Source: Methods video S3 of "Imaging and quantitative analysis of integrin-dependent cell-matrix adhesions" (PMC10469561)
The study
A methods paper on staining, live imaging and quantifying the adhesions that attach cells to extracellular matrix through integrins. One section covers fibrillar adhesions, which in endothelial cells are associated with fibronectin fibrils.

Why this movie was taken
To illustrate live widefield imaging of fibrillar adhesions under thrombin. Human umbilical vein endothelial cells (HUVECs) in a monolayer transiently express GFP-tensin-1, which marks these adhesions; cells without the construct are not visible. The single GFP channel is shown in the RedHot colour table (black, red, yellow, white with rising intensity). Two fields are side by side; there are no labels, clock or scale bar. The caption gives 1 U/mL thrombin, one image per minute and 60 min in total, but the file has about 90 frames, so its timing is uncertain. The protocol adds thrombin 5 min after imaging starts; the addition is not marked here. The method describes Arg/Abl2-knockdown and control cells, but which were used in each field is not stated.

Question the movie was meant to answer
How do tensin-1 adhesions and the cells carrying them behave over time with thrombin, and do the two fields differ?

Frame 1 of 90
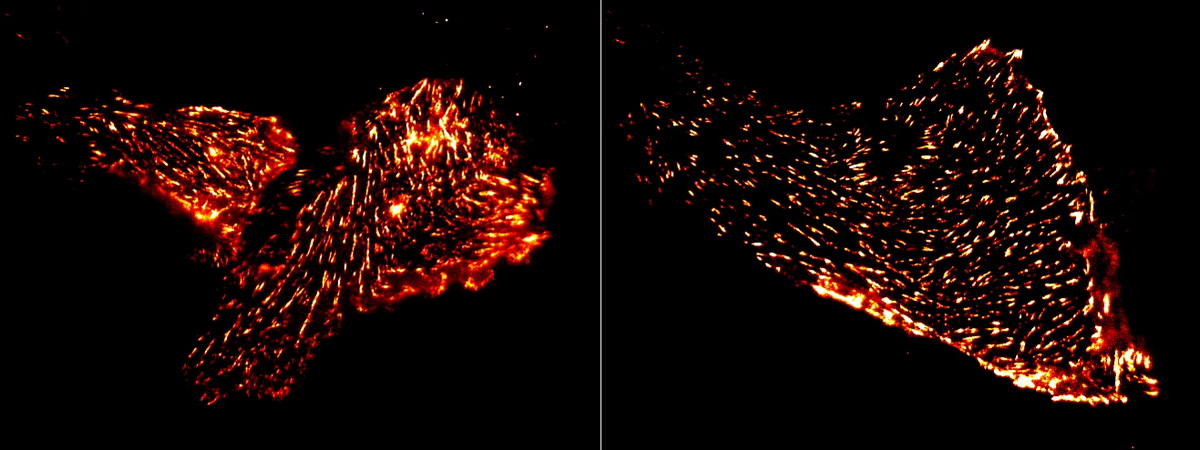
These endothelial cells hold onto their matrix through integrins, and GFP-tensin-1 shows where. Tensin-1 binds β-integrin tails and actin, so it links fibronectin outside the cell to the contractile cytoskeleton within. In other work, fibrillar adhesions arise as actomyosin pulls α5β1 integrins inward from peripheral focal adhesions, stretching fibronectin into fibrils. Thrombin is known to activate PAR1, and through it RhoA, ROCK and myosin II, which contract endothelial cells and open gaps between them. The experiment asks whether these adhesions resist, slide or come apart under that load.

The labelled cells are well spread and anchored across their undersides, probably at baseline because the protocol adds thrombin later. In the left field, at least two expressing cells carry long, roughly parallel adhesions, probably aligned with stress fibres; the larger area, perhaps more than one cell, also has diffuse, ruffled margins that suggest active or overlapping membrane. In the right field, a broad expanse carries shorter, discrete adhesions in sweeping arcs, with tensin-1 concentrated along its edges, where peripheral adhesions probably bear tension. Dark surroundings may hold unlabelled neighbours, so they are not evidence of gaps. Nor can these starting differences be assigned to Arg/Abl2 knockdown.

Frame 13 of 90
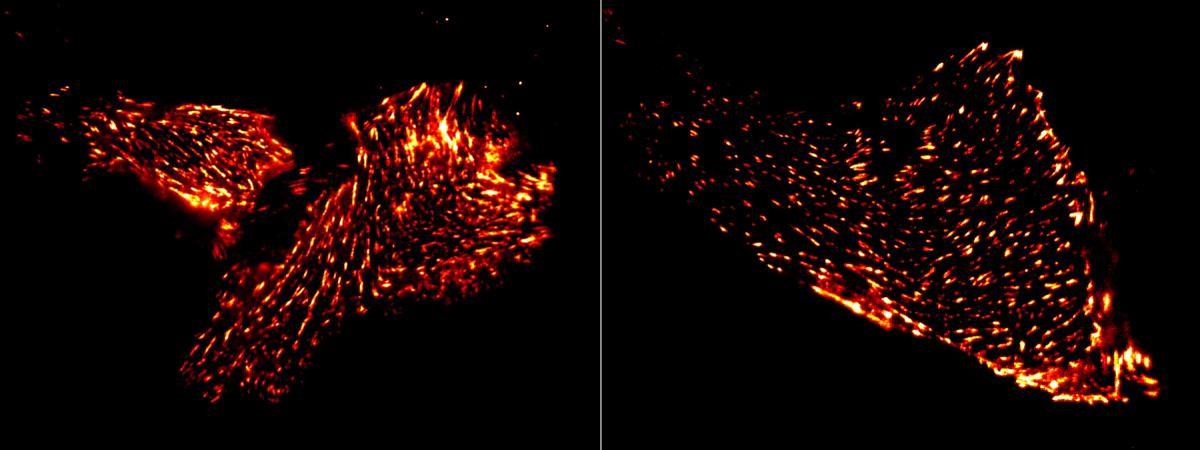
The cells' protrusive edges are quieting while most of the anchors beneath them hold. In the left field, the larger area's ruffled lower margin gradually loses its diffuse tensin-1 and breaks into small puncta, with little retreat of the adhesion-bearing area itself. This suggests that a thin lamella or ruffle is withdrawing. Where this area meets the neighbouring labelled cell, the neighbour's soft lower rim and the faint adhesions of the facing flank also thin, so a dark strip opens between them. Beside it, the long parallel adhesions barely move, and a bright central cluster fades while short adhesions around it become more distinct. In the right field, the diffuse signal outside the side edge weakens over the first nine frames, but the outline and the arcs of adhesions persist. Its adhesions then dim together by about a fifth between frames 10 and 11, too abruptly and evenly for tensin-1 loss, so this is probably focus or exposure.

Thrombin reduced lamellipodial protrusion in other endothelial monolayers (PMC4320108), which would fit ruffle loss before large-scale contraction. However, the left margin changes steadily from the earliest frames and shows no step at thrombin's expected arrival, so spontaneous ruffle turnover remains possible. Neither field yet shows gross contraction.

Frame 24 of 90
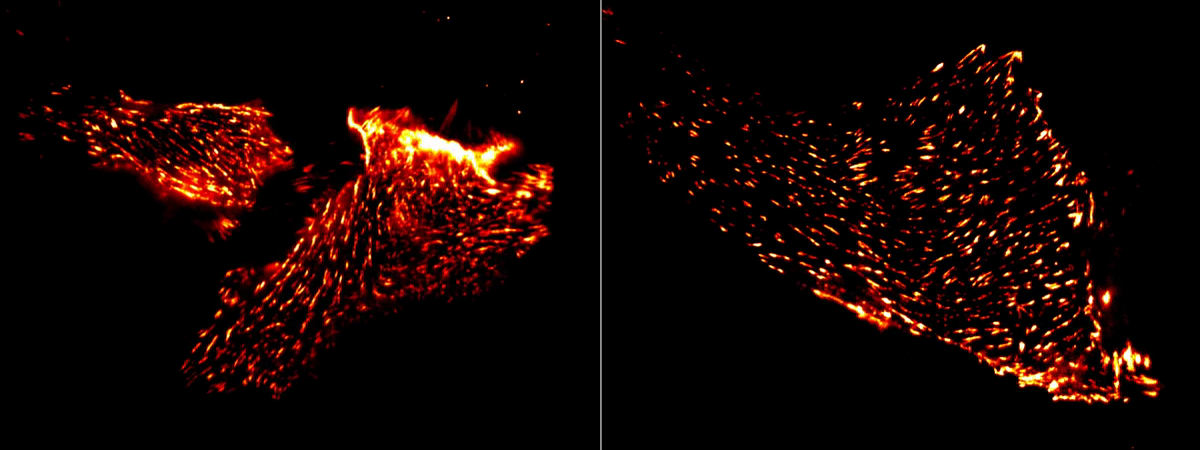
The larger cell area in the left field is now contracting at one edge, where pull seems to have overcome anchorage. Its upper margin retreats slowly at first, starting on the side away from the neighbouring labelled cell. From about frame 21 it draws in much faster, leaving a dense tensin-1 band and, beyond it, a thin strand in line with an earlier long adhesion, probably a retraction fibre. The collapse is still under way in the current frame, for a thin sheet at the near corner holds out. The slow-then-fast course suggests that as some adhesions release, load shifts to the rest until they fail together. The band probably combines crowded adhesions with piled-up cytoplasm and membrane, which widefield imaging would brighten, so it need not mean new adhesion assembly.

The long adhesions in the opposite arm hold their positions, so detachment there is not occurring. The neighbouring cell's soft lower rim keeps thinning, and the faint adhesions between the two cells dwindle to a small isolated cluster. Thrombin-driven RhoA–myosin contraction fits, but spontaneous retraction or pulling by an unlabelled neighbour could look similar. The right field keeps its outline and adhesion pattern, with only modest dimming along parts of its edge.

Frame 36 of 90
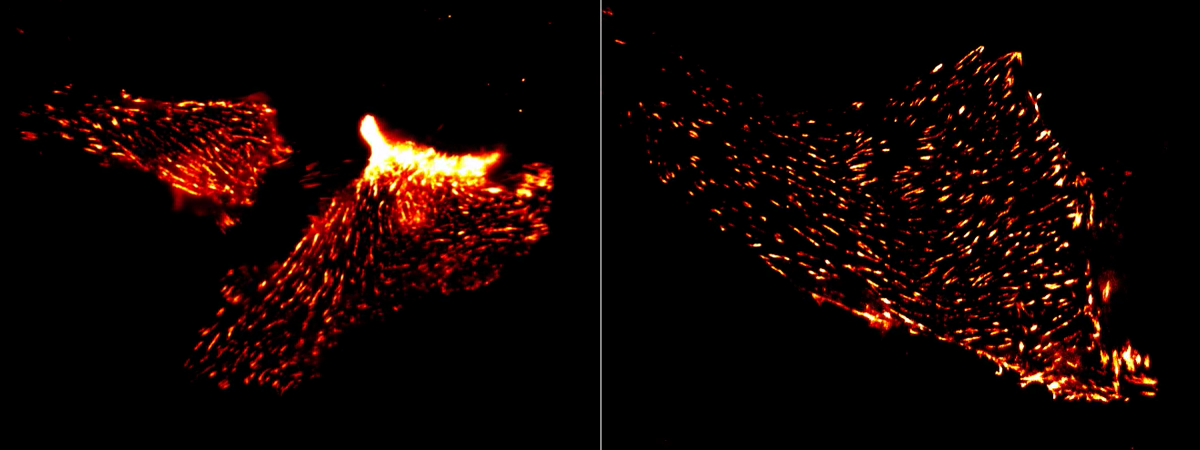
The collapsed margin in the left field is compacting against adhesions that still hold, so the contraction has nearly stalled rather than spreading through the cell. The last thin sheet at its near corner folds in within a few frames and rounds into a dense knob, while the far horn shortens. The faint strand beyond the margin fades, as expected if a retraction fibre broke or was reabsorbed. Movement then slows, probably because the remaining anchors balance myosin pull. The band is now saturated, so its brightness mainly reports thickened, piled-up cell body and cannot measure tensin-1 recruitment.

Long adhesions in the opposite arm mostly stay in place, but the arm's tip loses a good part of its outer adhesions, and the main body's lower flank has sparser, dimmer puncta, suggesting weakening attachment there. The neighbouring labelled cell is also letting go of its lower edge: the rim has thinned to a soft fringe slung between the cell and a small outlying cluster of adhesions, as if loosening before withdrawal. Its upper facing corner instead extends a little as a soft tongue, so behaviour differs even within one cell. The right field's adhesion arcs persist, with only local fading along one side.

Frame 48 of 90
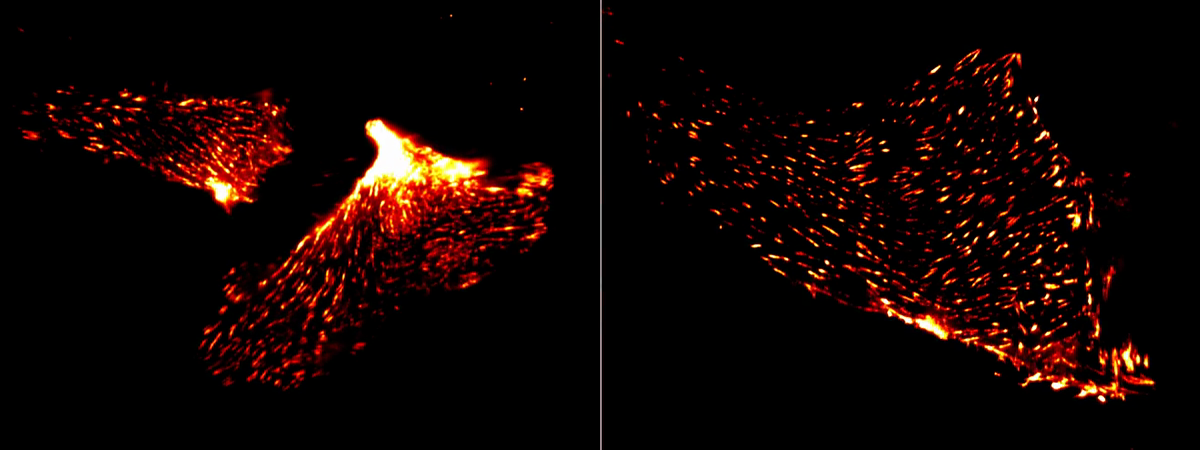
Contraction is now drawing in the margins of several cells, but it still works locally, against adhesions that mostly hold. In the left field, the neighbouring cell's soft fringe folds inward from about frame 40 and condenses into a bright knot at one corner, while the long adhesions behind it barely shift. This fits an edge that had loosened before it withdrew.

The larger cell's facing flank loses its small projections and straightens into a taut, tensin-1-rich edge running from the dense knob to the opposite arm, as expected if an actomyosin bundle were pulled tight between remaining anchors. The dense band thins at its far end and gathers towards the knob. A few isolated adhesions in the space between the cells fade in place, suggesting tensin-1 loss from remnants left behind.

Attachment is also being built elsewhere. On the lower flank of the opposite arm, a new adhesion appears near frame 38 in a previously empty recess and enlarges, probably under a thin sheet spreading into it. The right field contracts too: part of its lower edge pulls in and condenses into a bright streak, though the interior adhesion arcs hold. Thrombin-driven RhoA signalling could explain the contraction, but so could spontaneous edge turnover.

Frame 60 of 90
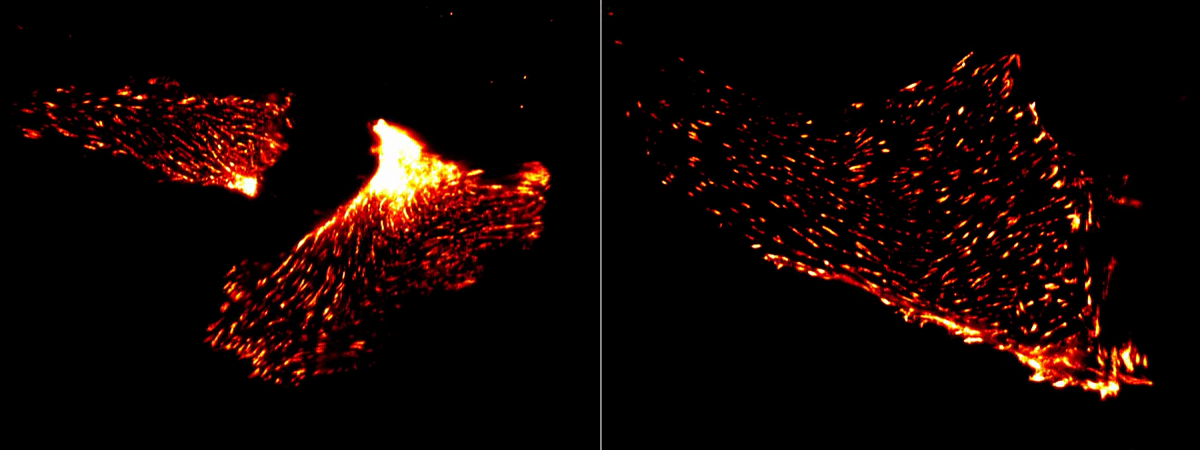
Contraction is now spreading along cell edges rather than across the adhesive undersides. In the right field, the short tensin-1 streak extends in both directions until most of the lower margin forms a narrow, nearly continuous band that has drawn in slightly, while the interior adhesion arcs stay in place. Its load probably passes from adhesion to adhesion along a peripheral actin bundle. Piled-up membrane could also produce much of this signal, so it need not mean new adhesion assembly.

In the left field, the larger cell's dense band shortens further from its far end and gathers into a broader knob, but the long adhesions fanning out below keep their positions and probably carry part of the pull. The neighbouring cell's knot slides along its lower edge to the facing corner without wider detachment.

Both left-field cells also gain new footholds away from their contracting edges. The arm's lower flank adds short crosswise adhesions in the recess, and the neighbouring cell builds a small row of puncta just beyond its upper edge. Local spreading is therefore running beside contraction, perhaps driven by Rac, though no reporter shows this. Both fields now contract at their margins, so in that respect they differ more in extent than in kind.

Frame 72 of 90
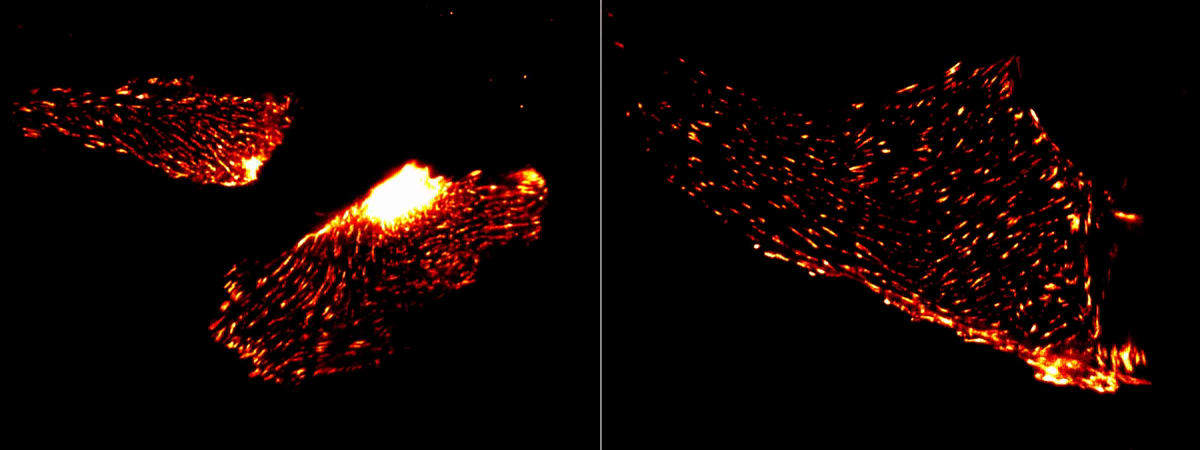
The larger cell in the left field loses an outer anchor, and its contracted margin recoils onto the adhesive base. The tensin-1-dense knob had stayed drawn out to a point; from about frame 61, within some four frames, the point rounds up, briefly leaving a faint remnant, and the mass then only settles slowly inward. This fast-then-slow course suggests release of stored tension rather than steady crawling, so the knob had probably been held at its tip as well as by the adhesions below. Those fanning adhesions and the lower part of the taut flank barely shift, so the failure stays local. As the mass clears the adjoining margin, discrete adhesions become visible there, probably uncovered rather than newly built.

The arm's lower flank meanwhile keeps filling its recess with crosswise adhesions, and the neighbouring cell's row of puncta beyond its upper edge lengthens, so both cells still spread in places. The neighbour's knot shifts slightly inward along its corner. In the right field, the marginal band thins midway but stays dense at its corner, and a short streak brightens outside the side edge, perhaps a residual process. The interior adhesion arcs hold.

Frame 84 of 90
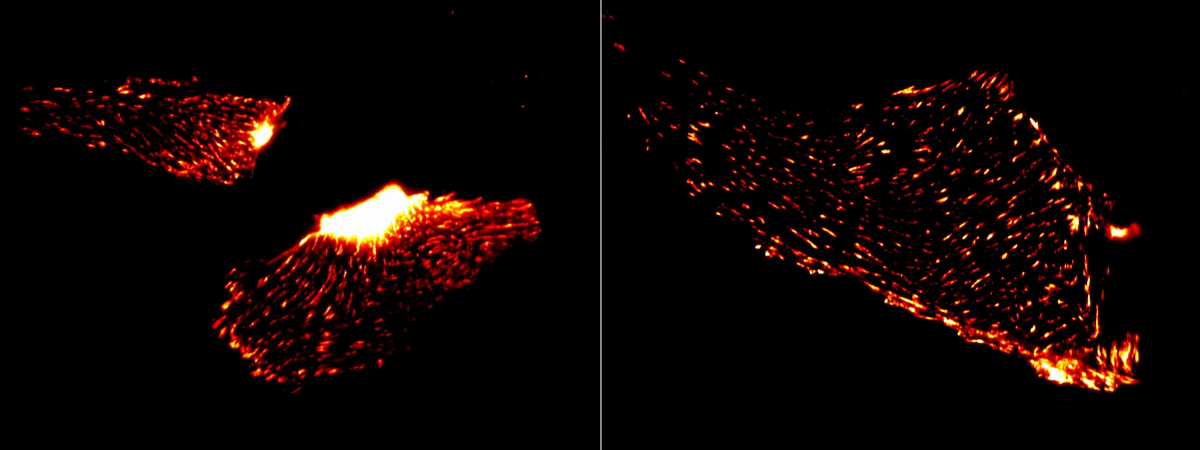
The larger cell in the left field loses another edge anchor, and its slack margin is reeled in along the top of an adhesive base that still holds. The tensin-1-rich corner of the arm beside the dense mass stays put at first. From about frame 79 it lets go and, within about four frames, slides along the margin and merges into a diffuse patch beside the mass. The nearly parallel adhesions just beneath remain, so probably a folded edge released rather than the whole arm. The mass itself flattens and creeps toward the opposite arm, probably as myosin tension rebalances.

The neighbouring cell's knot leaves its corner and compacts midway along the facing edge, exposing adhesions behind it. Its row of puncta beyond the upper edge persists, as do the crosswise adhesions in the arm's former recess, so the recently gained footholds survive this release.

In the right field, the upper corner now draws in and a streak forms along the adjoining margin, while the outlying process rounds up, as a retracting remnant might. Interior arcs still hold, so both fields keep contracting locally at their edges.

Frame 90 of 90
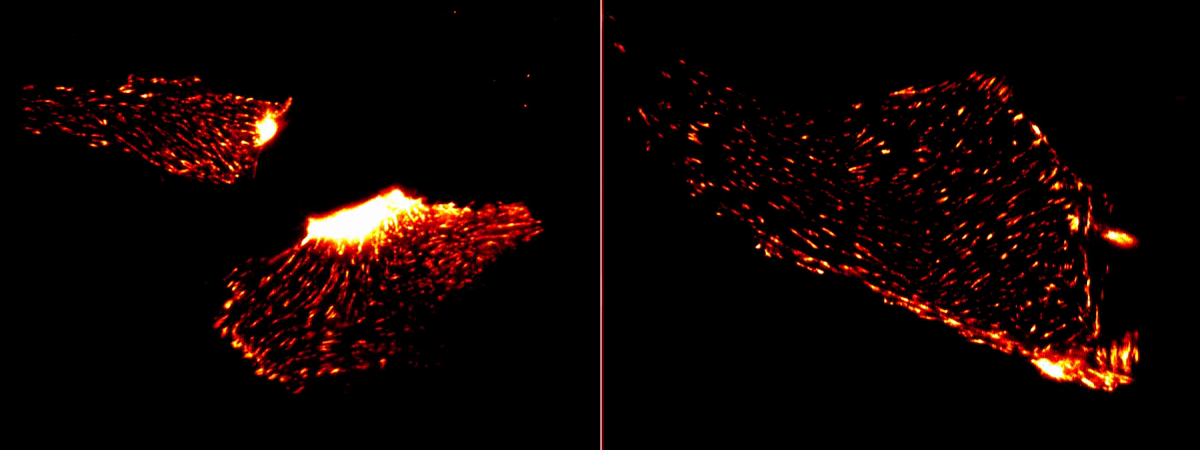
The larger cell in the left field is settling into a new force balance, with no further sudden release. Its dense, saturated mass keeps flattening as the end facing the opposite arm creeps along the flank and then nearly stops, while its peak hardly moves. That decelerating creep fits myosin tension redistributing after the last edge slipped, though piled-up cytoplasm spreading over the adhesive base could look similar. The fanning adhesions beneath it and those in the side arm hold their positions.

Local spreading continues at the same time. In the arm's former recess the crosswise adhesions remain, and faint new puncta appear beyond them in the last few frames, as early adhesions under a thin advancing edge might. The neighbouring cell keeps its row of puncta beyond the upper edge, while its knot shifts only slightly along its facing edge. In the right field, the outlying process changes only in shape, and the marginal band and interior arcs persist.

The movie therefore ends with contracted edges above largely stable tensin-1 adhesions and limited respreading, without recovery of the collapsed margins. Margin collapse is greater in the left field, but without marked thrombin addition or known genotypes, neither thrombin nor Arg/Abl2 loss can be assigned as the cause.

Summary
Endothelial cells balance actomyosin pull against integrin anchorage to fibronectin; GFP-tensin-1 marks where integrins and actin are linked. Timing is given in frames because the clock is uncertain.

The cells began well spread, and the left area's ruffled margin faded largely by frame 13, as a strip opened between it and the neighbouring cell. The larger left area then lost its upper margin, slowly until about frame 21 and quickly to frame 29. The margin compacted into a saturated mass by frame 48, recoiled when its tip released at frames 61–64, lost another edge anchor at frames 79–82, then flattened. The neighbouring cell condensed a loosened edge into a knot by frame 48. In the right field, the lower margin condensed into a band by frame 60, and an upper corner drew in mostly after frame 72.

Most interior adhesions held, but not all, and the left arm lost its original tip. Spreading ran alongside contraction: the arm's lower flank gained adhesions from about frame 38, and the neighbouring cell built a row beyond its upper edge from about frame 48. RhoA–myosin contraction probably drove the collapse.

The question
The movie answers this partly. Tensin-1 adhesions often persist while cell edges contract locally above or beside them (frames 24, 48, 72 and 90), although some fade or are lost at margins. About 60–70% of the brightest interior adhesions sampled in each field's main cell kept a counterpart in place from frame 1 to 85, against about 20% expected by chance. The fields therefore differ mainly at their edges: the left area collapses strongly, while the right keeps its broad shape with later, milder changes. Their starting shapes also differ, and each field holds few labelled cells.

In other work on HUVECs, thrombin made fibrillar adhesions slide, accumulate and disappear in control cells, while Arg-depleted cells resisted this and stayed better spread (PMC7996118). The left field resembles the control pattern and the right the depleted one, but the movie does not state genotypes, so this is a guess. Nor can it show that thrombin caused the changes, because its addition is unmarked and there is no untreated comparison. The right field's sudden dimming at frames 10–11 is probably focus or exposure, later dimming may include bleaching, and unlabelled neighbours prevent judging barrier gaps.

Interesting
First, dense tensin-1 masses slide along margins over adhesions that barely move (frames 48–90). Contractile cortex may be uncoupled from basal anchors, or the mass may be piled-up cytoplasm. In other cells, actomyosin force was needed to form fibrillar adhesions but not to maintain them (PMC9462884), so their persistence need not mean they bear the load. I am confident of the movement, less of its nature. Confocal or TIRF imaging with a volume marker and labelled myosin would separate these.

Second, both left-field cells add adhesions away from their collapsing edges, in the arm's empty recess (from about frame 38) and beyond the neighbour's upper edge (from about frame 48), and largely keep them. In HUVECs, thrombin first suppresses Rac1 and Rac1 activity rises again after 30–60 min (PMC4254100), so this could be early recovery, or ordinary edge turnover. I am confident of the extension; the mechanism is a guess. Rac and RhoA biosensors, plus a membrane marker, would test it.

Third, the larger left cell area retracts in bursts separated by slow settling (about frames 21–29, 61–64 and 79–82), suggesting anchors fail as load shifts among them. I am fairly confident of the timing, not of the forces. Traction force microscopy with labelled fibronectin and graded myosin inhibition could test whether local stress predicts each release.

